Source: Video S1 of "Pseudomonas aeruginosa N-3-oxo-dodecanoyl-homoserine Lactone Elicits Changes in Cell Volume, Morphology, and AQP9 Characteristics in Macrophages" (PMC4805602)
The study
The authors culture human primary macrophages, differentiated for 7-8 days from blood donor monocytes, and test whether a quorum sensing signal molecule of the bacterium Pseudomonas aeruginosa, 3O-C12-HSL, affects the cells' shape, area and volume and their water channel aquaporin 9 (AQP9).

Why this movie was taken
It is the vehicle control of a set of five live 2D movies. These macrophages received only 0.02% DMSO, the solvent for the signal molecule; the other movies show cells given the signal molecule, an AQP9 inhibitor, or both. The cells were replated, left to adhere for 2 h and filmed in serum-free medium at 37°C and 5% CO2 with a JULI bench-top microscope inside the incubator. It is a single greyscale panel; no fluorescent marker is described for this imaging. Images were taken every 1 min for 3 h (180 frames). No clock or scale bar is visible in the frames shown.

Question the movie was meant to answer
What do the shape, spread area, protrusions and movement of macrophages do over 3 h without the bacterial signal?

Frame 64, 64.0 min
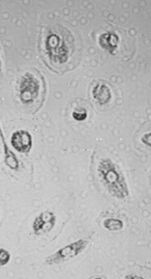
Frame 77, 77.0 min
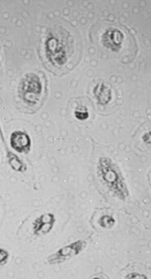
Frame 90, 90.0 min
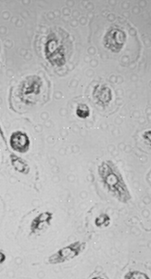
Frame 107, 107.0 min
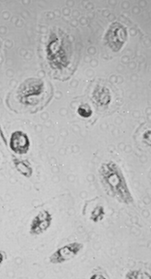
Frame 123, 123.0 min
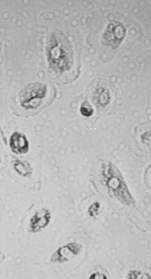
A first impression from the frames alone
The cap-like cell turns its whole internal axis toward the pale cell before their bodies meet. SEEN: the cell keeps a very dense crescent on one side and a pale dome on the other throughout. Up to about 77 min the crescent lies squarely at the base. By 87-98 min the crescent-dome axis has tilted so that the dome faces the pale cell, with a gap still between the bodies; by 123-128 min the dome is pointed and then straight-edged there. The crescent stays mainly on the trailing side. The cells' thin skirts come close by about 77-87 min, around when the turn begins. INFERENCE: the turn could be guided by first lamellar touch or by a diffusible cue, not only by body contact. Alternatives: chance direction, or the cell rolling passively as one attachment pulls.

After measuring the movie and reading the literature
One macrophage's body tilts toward its neighbour
In one pair of untreated human macrophages, one cell's lopsided body tilted about 30 degrees toward its neighbour before the two dense bodies met, but this happened once, and other cells' turns went toward the nearest neighbour only 9 times in 18, so nothing shows that the neighbour caused it.

First, what failed or could not be tested. The explanation I first preferred, that the body swings into line after a change of travel, did not survive its test: in 11 other cells, axis and heading agreed within 45 degrees in 9 of 43 windows, 13 of 37 at 20 min lag and 10 of 31 at 40 min, near chance. A test against matched untreated pairs cannot be run: one control movie exists and supplies only 2 of my 26 comparison windows.

What is seen is one event in one pair. A macrophage with a dense crescent and a pale dome lies near a flat, pale neighbour. Its crescent-dome axis stays within a few degrees of upright until about 80 min, then moves to 27-30 degrees by 105-145 min, by two measures; two cruder measures show less. The dense bodies are still apart, with the thin skirts between them, and the straight edge appears near 126 min. The first reader's observation therefore holds, with corrections: the axis stops 15-20 degrees short of the neighbour and later falls partly back, and the skirts met earlier, at about 58-75 min.

Which came first is unresolved. The estimated onset shifts with the fitting window, from 68 to 78 min, with limits of 58-87, overlapping skirt contact. The cells also begin closing faster at about 75 min (62-86). That timing fits a touch effect. An early sideways drift at about 35 min appears in the laboratory frame and relative to the pale cell, but not relative to six other cells.

Is the direction special? Among other cells, 9 of 18 sizeable turns went toward the nearest neighbour, and 0 of 3 at close range; 12 of 26 windows changed by at least 25 degrees. In the same field, one cell rotated 39 degrees the other way and another up to 27. These cells are noisier than the cap, mostly treated, and partly repeated, so a real bias could be missed.

I judge undirected reorientation most likely (about 55%), skirt contact possible (20%), and tilt or refraction of the unlabelled crescent possible (12%). All causes are inferred. The nearest opened work shows fly hemocytes responding at lamellar overlap before bodies meet, though they then separate. The source paper prints this pair in Figure 1C at 60 and 120 min without remark; its text, Table 1, Table S1 and Figure S1 concern area, polarity and protrusions. What is left as new is one timed example, with no demonstrated cause.

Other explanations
1. Skirt contact steers or pulls the body (about 0.20, half of it steering, half passive pull). For: skirts met at about 58-75 min, onset 58-87 min, closing speed doubles at 75 min (62-86). Against: 1 pair; order not resolved; 0 of 3 close-neighbour turns and 9 of 18 turns overall went toward the neighbour. Needs dyed membranes and many untreated pairs; cannot be run here.
2. Axis lags a change in travel direction (about 0.10). This was my first choice; its test came out against it. In other cells axis and heading agreed within 45 deg in 9/43 windows (no lag), 13/37 (20 min) and 10/31 (40 min), 11 cells, near the 25% expected by chance, resultant 0.13-0.17; and the cap's 35 min change vanishes relative to the median of other cells. For: laboratory and pale-cell frames give 30-35 min.
3. Tilt, roll or a refraction change in an unlabelled crescent (about 0.12). For: brightfield cannot identify the crescent; centroid offset is weak. Against: the pattern matches a rigid rotation, r mostly 0.83-0.98 to 145 min.
4. Diffusible cue (about 0.03). No gradient or perturbation; no neighbour bias.
5. Image rotation or registration: rejected; rings are stable and the round cell rotates the opposite way.

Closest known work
Nearest, PMC4398973 (opened): Drosophila hemocytes; lamellae touch 105±22 s before microtubule alignment, actin networks couple and stress redistributes. Same: cells respond at lamellar overlap before bodies meet. Differs: in vivo, seconds to minutes, cells then separate, no body-axis angle.
PMC9179490 (opened): Dictyostelium; a new pseudopod is followed by reorientation of the centrosome-nucleus axis within seconds. Same: an internal axis reorients in a motile cell. Differs: labelled organelles, no neighbour; the analogous axis-heading link was not found here.
PMC7554939 (opened): review of osteoclast and macrophage fusion; precursors migrate, collide and detach, often meeting by lamellipodia. Differs: no axis measurement.
PMC4342038 (not opened, abstract): unstimulated macrophages migrate spontaneously.
Left as new: one timed example in human macrophages, without a demonstrated cause.

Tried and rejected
Claim that the axis turn lags a change of heading at 35 min: withdrawn as the main explanation after a check (9/43, 13/37, 10/31; frame-dependent hinge). Claim that skirt contact clearly precedes onset: withdrawn, because onset spans 58-87 min across windows.
Plane-fit and minor-axis angles: unstable, contaminated by the pale cell late on. Automatic body gap: stuck at its 2.2 px floor from mask dilation. Centroid offset: noisy.
Positive control: the base-rate dipole applied by hand to the cap recovers +32 deg (window from 65 min) and 2-7 deg before 45 min; the automatic tracker did not pick up the cap itself.
Searches found no direct match.

